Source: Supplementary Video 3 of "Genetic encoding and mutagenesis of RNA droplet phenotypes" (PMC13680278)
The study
A cell-free system with no living cells. T7 RNA polymerase transcribes a DNA template into RNA that folds into four-armed nanostars, which stick together through kissing loops and form liquid droplets. The authors mutate the template and compare the resulting droplets (Mut) with unmutated ones (WT).

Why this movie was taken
It follows the inside of Mut droplets over many hours. Rounded compartments inside a droplet are called vacuoles in the paper. Imaging is bright-field, chosen because its depth of field is larger than that of confocal fluorescence, so objects at different heights can appear overlaid. There is no fluorescent marker; grey levels are transmitted light. Single panel. The printed clock runs from 41:00:00 to 63:20:00 (h:min:s), probably counted from the start of transcription; 68 frames, which works out at about 20 min apart. Scale bar 50 µm. A yellow arrow added by the authors marks a site of interest. Transcription samples were kept at 37 °C.

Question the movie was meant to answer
How do the vacuoles inside Mut droplets behave over this period, and do they interact with each other?

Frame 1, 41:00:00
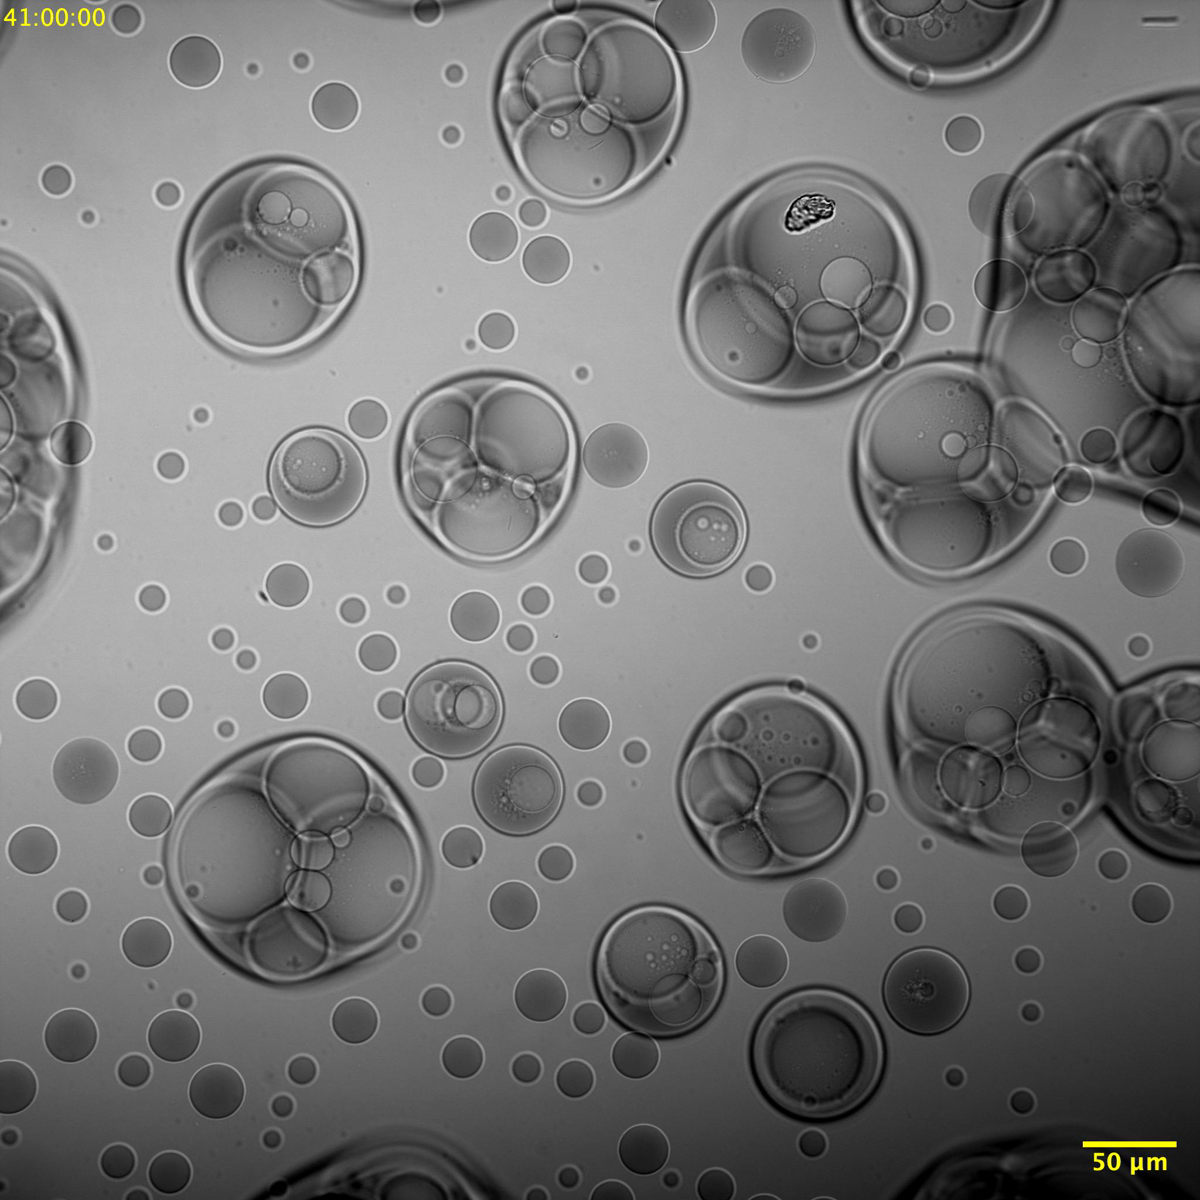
This is a cell-free condensate: T7 RNA polymerase copies a DNA template into RNA that folds into four-armed nanostars, and kissing loops between their arms hold the strands together as a liquid. Because these bonds can break and re-form, such droplets generally flow, round up under surface tension and fuse. Here the template is mutated, and the question is whether the vacuoles inside the droplets persist, move, merge or empty.

By 41 h the RNA has already separated from the surrounding solution and the vacuoles are well developed, so the movie starts late in the process. Compartment number rises with droplet size: most droplets of about 10–30 µm look uniform, several near 50 µm hold one main vacuole, and those around 100 µm or more hold several. In the large droplets, vacuoles fill much of the volume, leaving RNA-rich material as a rim and as walls between them, and the crowded outlines bulge away from a circle. The vacuoles are probably dilute, RNA-poor liquid, though grey level alone cannot prove it. Many contain smaller round bodies, perhaps nested droplets, but objects at other heights could look the same. One holds a rough, irregular clump, possibly a precipitate. Fusion cannot be judged from a single frame, since crossing outlines may be overlap in depth.

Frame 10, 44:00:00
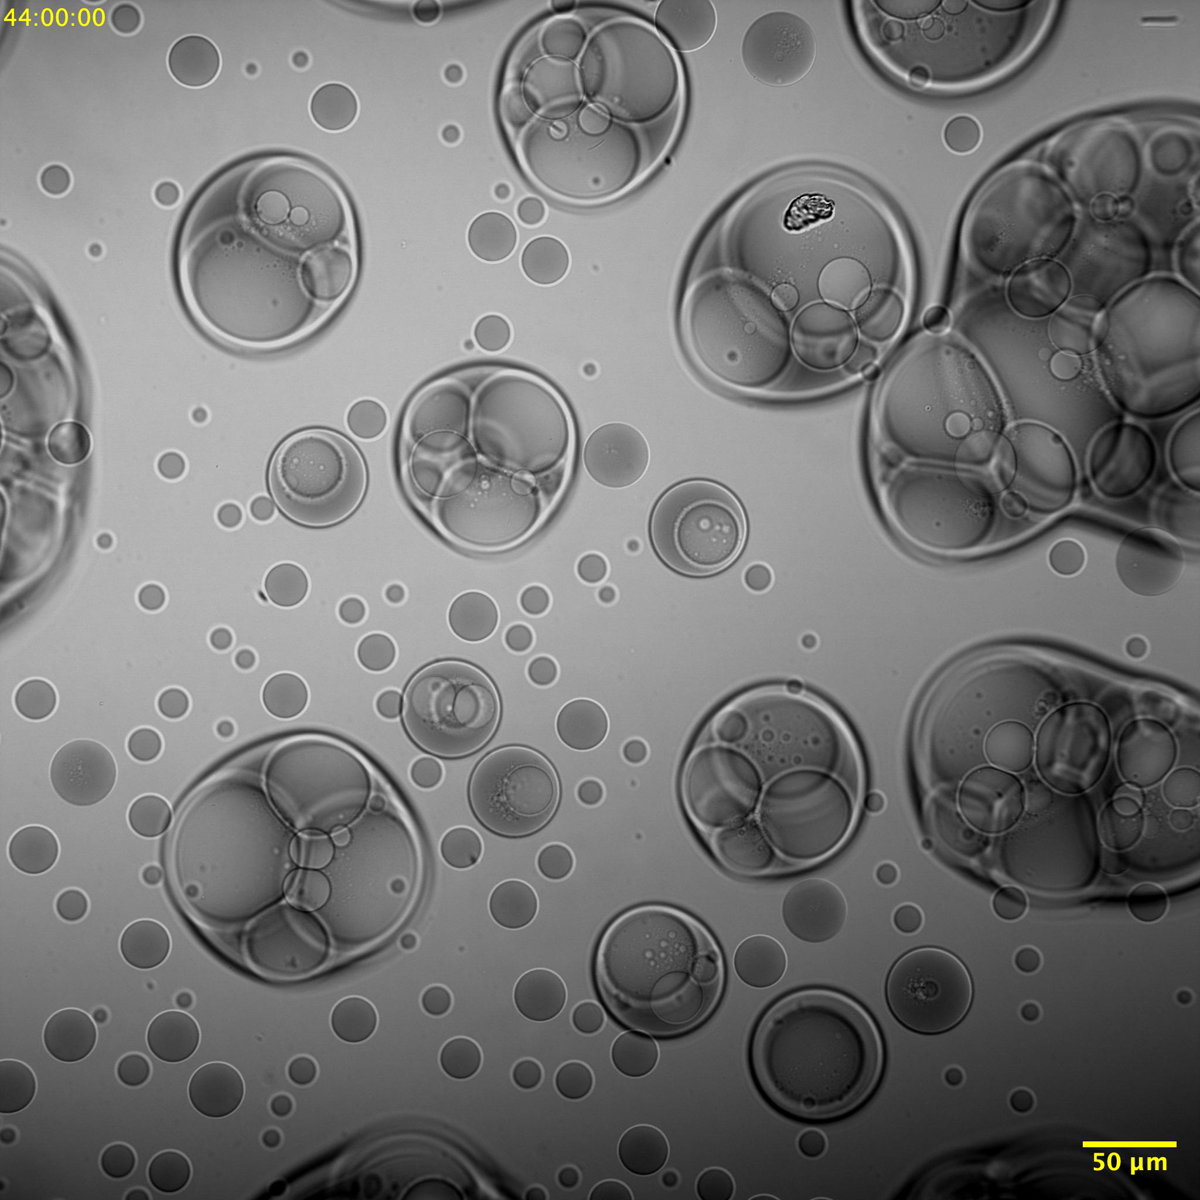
The RNA-rich phase is still liquid at 41–44 h, because two pairs of large droplets coalesce while most vacuoles stay separate. This settles the two contacts left open earlier: they are real joins, not overlap in depth. In the lower pair, the deep notch between partners opens within the first hour or so, then relaxes more slowly into one broad, still elongated outline. In the upper pair, the smaller droplet is drawn into its giant neighbour and their junction widens.

Surface tension probably drives this, as kissing loops break and re-form to let the strands flow; relaxation over hours suggests high viscosity relative to that tension. Vacuoles move with the flow: one near the upper junction rounds from a pointed shape, and those of the lower pair are brought side by side. No vacuole merger is clear, so RNA-rich walls probably still separate them, though depth overlap could hide one. Isolated droplets keep nearly the same vacuole arrangement, so rearrangement is concentrated where droplets fuse.

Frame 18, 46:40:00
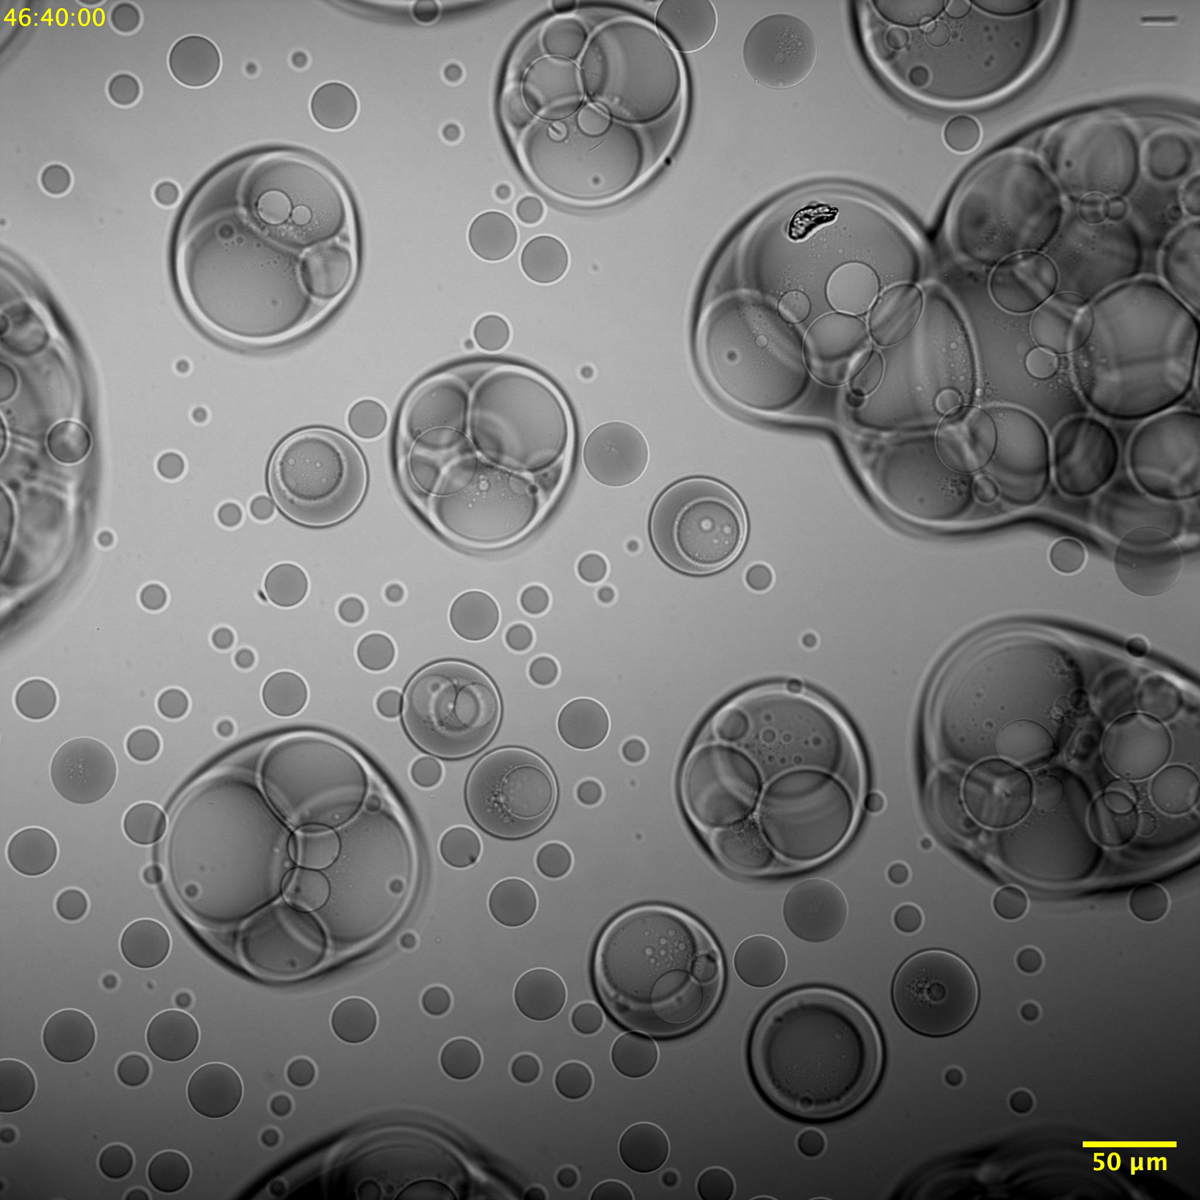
A third large droplet, the one carrying the rough clump, now coalesces with the giant, confirming that the RNA-rich phase still flows at 46 h. The two press together until about 45:00. Within the next 20 min or so a neck opens, and by 46:40 it spans roughly 110 µm. Surface tension probably drives the widening, after the thin film of solution between them drains and kissing loops bond across the gap. One vacuole at the junction is squeezed from round to a narrow ellipse, then starts to broaden. Outlines there stay distinct and the clump keeps its place, so those RNA walls probably survive.

The first vacuole merger appears in the lower-right fused droplet. Two neighbouring vacuoles, separate at 44:20, share one pear-shaped outline at 44:40, which rounds up by about 45:20. Rupture of their RNA wall, then surface tension, explains this sequence better than overlap in depth.

Nearby, an oval vacuole shrinks from about 41 by 50 µm at 44:40 to a sliver of 15 by 25 µm at 46:00. It probably drains through a small opening, though whether into a neighbour or the outside solution is not visible. Isolated droplets keep their arrangement.

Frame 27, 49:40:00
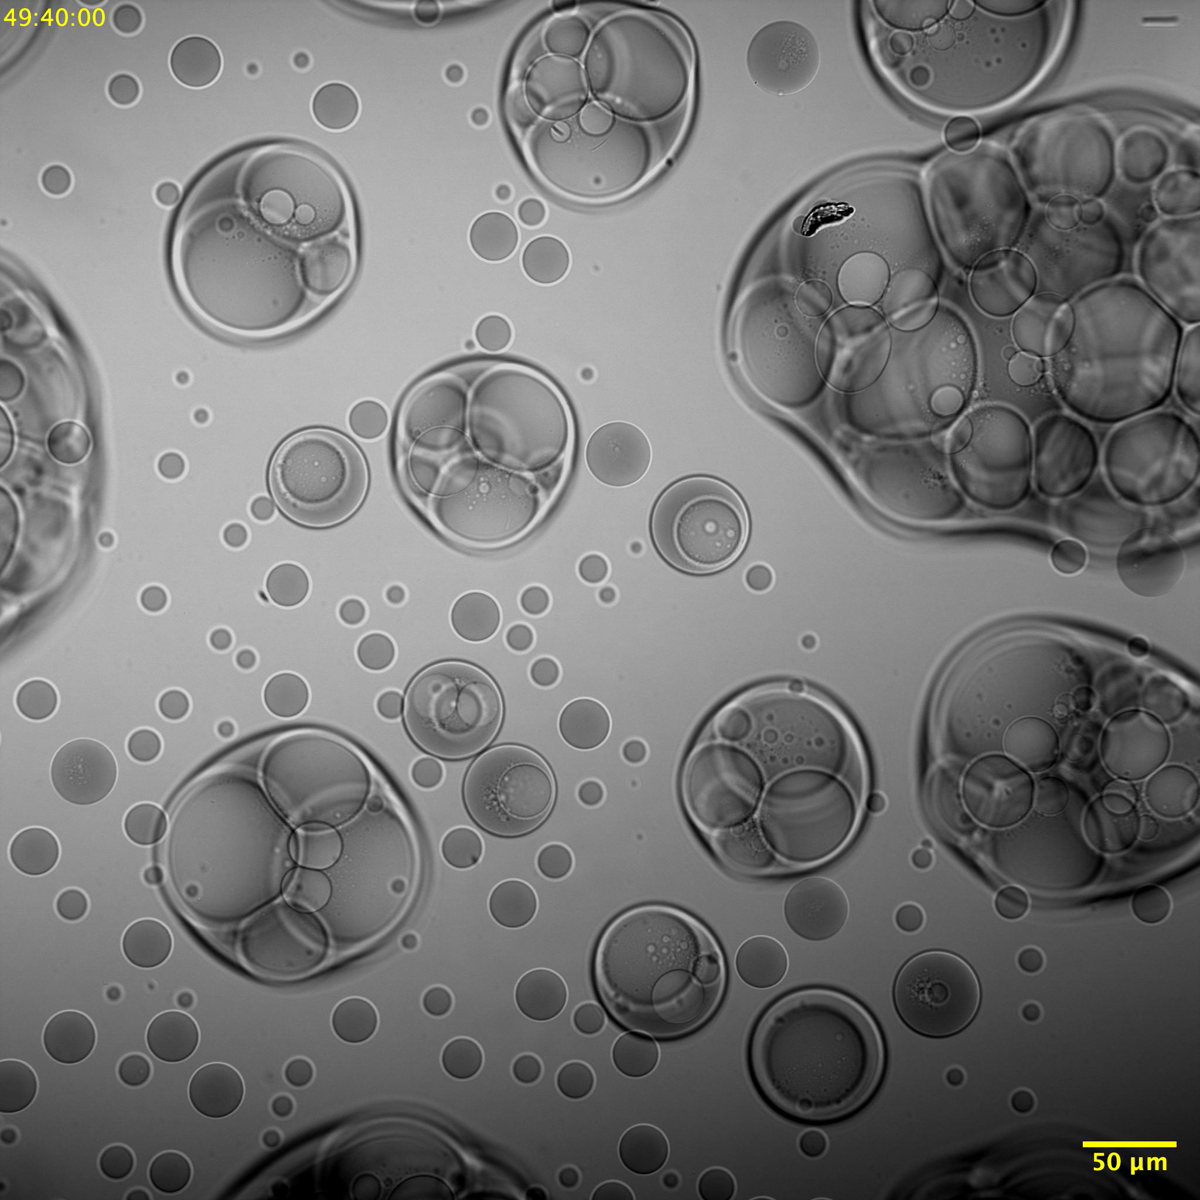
The joined clump-bearing droplet and giant keep relaxing into one body, and two vacuoles beside the clump's vacuole merge. The two small overlapping compartments are separate at 47:40, share one notched outline at 48:00 and form a smooth oval by 48:20 that persists. Passing from two outlines through a notched one to an oval is what a ruptured RNA wall followed by rounding under surface tension would give, so overlap in depth is an unlikely explanation.

The upper notch shrinks to a shallow dent by about 48:20 and changes little afterward, while the clump-bearing lobe's outer edge draws in by roughly 15 µm. Surface tension probably pulls material into the sharpest concavity first. The broader lower concavity still persists at 49:40, perhaps because crowded vacuoles slow the flow. As the lobes close up, a vacuole from the giant presses against the clump's vacuole and flattens along a shared wall, so a thin RNA-rich film probably still separates them.

A small uniform droplet touching the large one at the top is absorbed: its outline becomes a bulge of the larger droplet by 48:20 and flattens over the next hour. Isolated droplets keep their vacuole arrangements.

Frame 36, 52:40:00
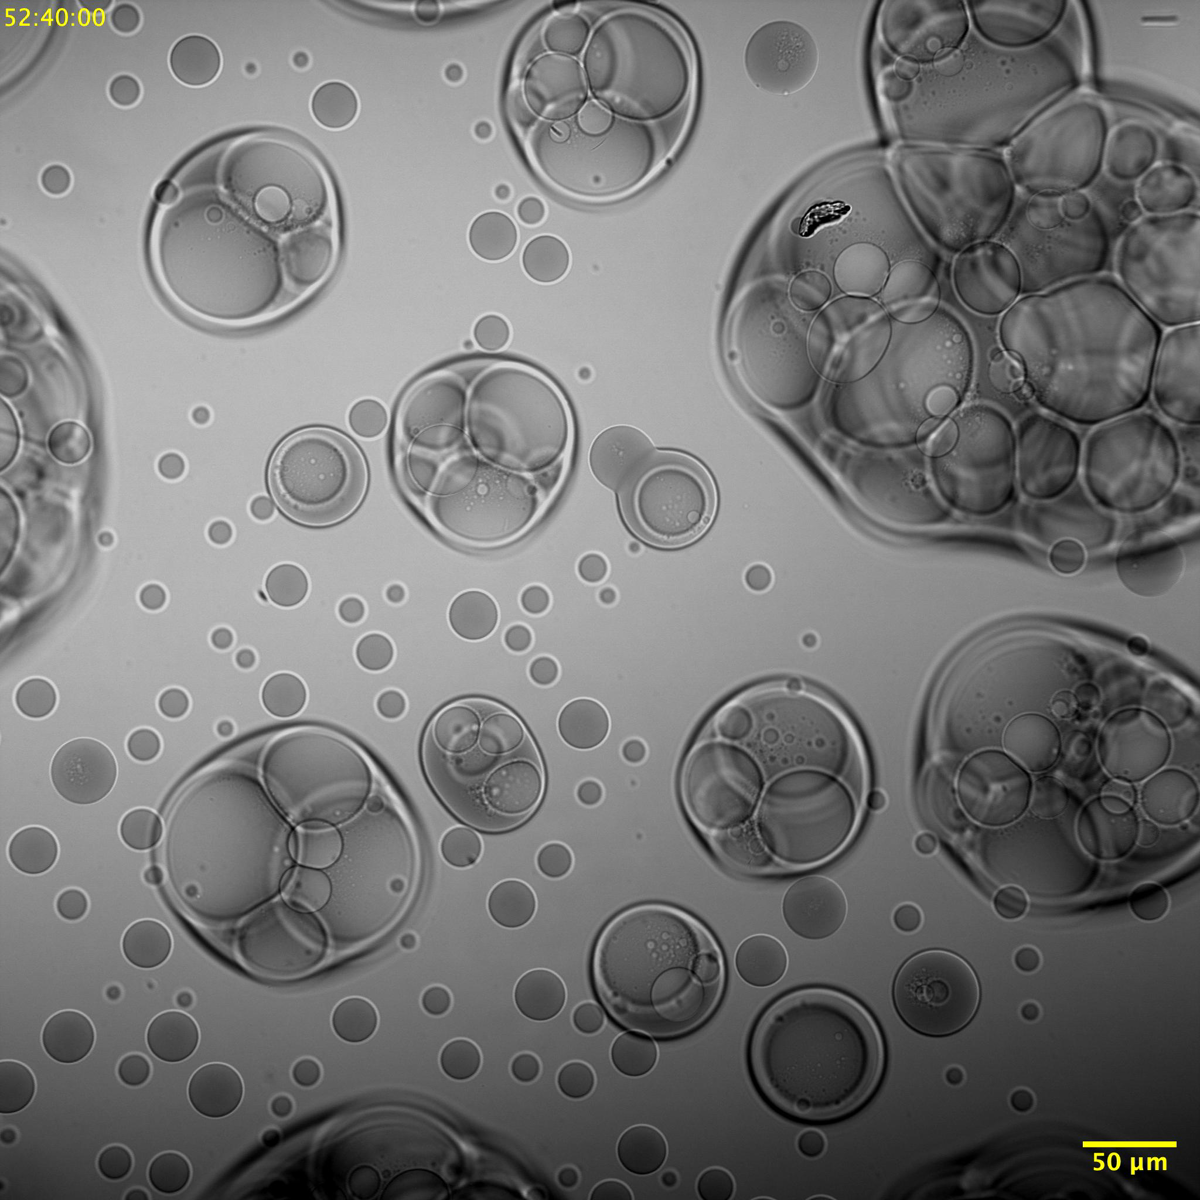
A vacuole wall now probably ruptures inside the giant. Between 52:20 and 52:40 an oval vacuole disappears just as its large polygonal neighbour expands into that space, leaving one compartment with an angular shoulder. Depth overlap could hide one outline but would not make the neighbour grow, so merger is the better reading.

Meanwhile another vacuole-filled droplet, whose contact with the giant opens at about 51:20, joins it; their junction spans roughly 110 µm by 52:40. A flattened vacuole edge crosses that junction, so RNA-rich material probably still separates the compartments on either side. Flow from this fusion may have helped thin the wall that broke.

Two droplets of about 50 µm, already touching when the interval begins, have an open neck by 51:00 and form a smooth oval by 52:40, keeping several distinct vacuoles. Their faster relaxation than the larger pairs fits surface tension working against viscosity, since bigger bodies must move material farther. Another vacuolated droplet meets a uniform one: a film line still crosses their contact at 52:20, but by 52:40 their RNA-rich interiors are continuous through a neck of about 33 µm, so fusion has just begun.

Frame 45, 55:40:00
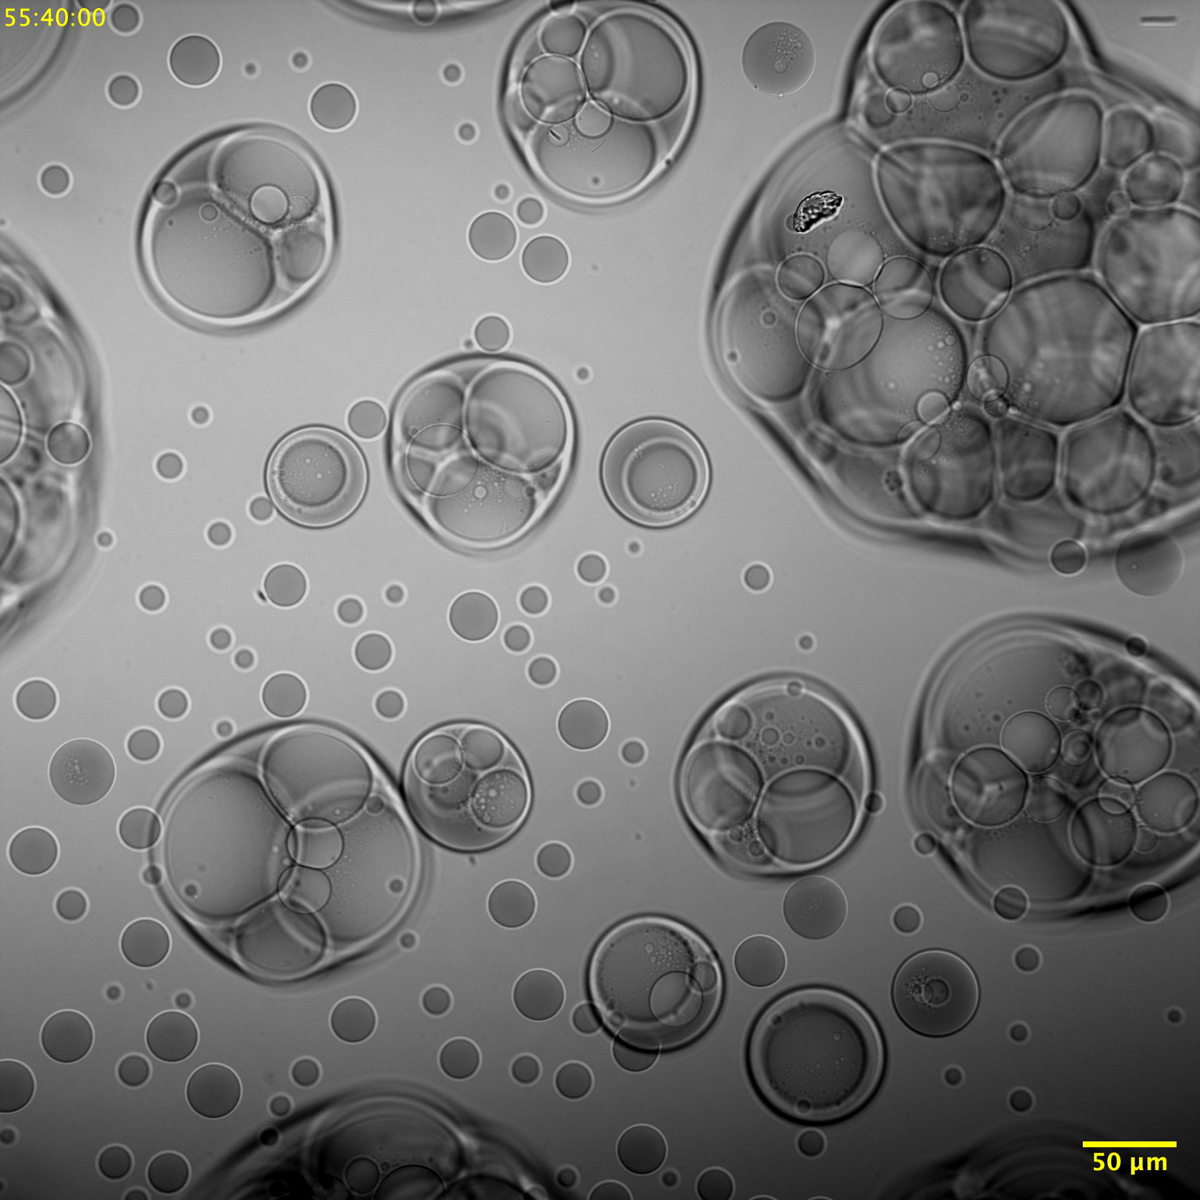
The RNA-rich phase still flows at 55 h, and the fusion of the vacuolated droplet with its uniform partner goes to completion. They share a smooth, waisted outline by 53:00, form an oval by 53:40 and are nearly round by 54:20. The product is about 59 µm wide, close to the summed volumes of its parents. Its main vacuole persists, moving from one side toward the middle, so the added RNA probably joins the rim and spreads around the vacuole without breaking into it. A small pale body at that vacuole's edge fades out by about 53:20; it may have been a small compartment opening into the large one.

In the giant, the junction with the upper droplet widens from about 110 to 135 µm, and the wedge-shaped vacuole there rounds up, probably as crowding eases. The large polygonal vacuole stays single, supporting the earlier merger; no new one is clear.

The droplet formed by the earlier 50-µm pair rounds up and touches a larger neighbour, their outlines still distinct. A small droplet beside it is engulfed and disappears by 55:00, probably absorbed.

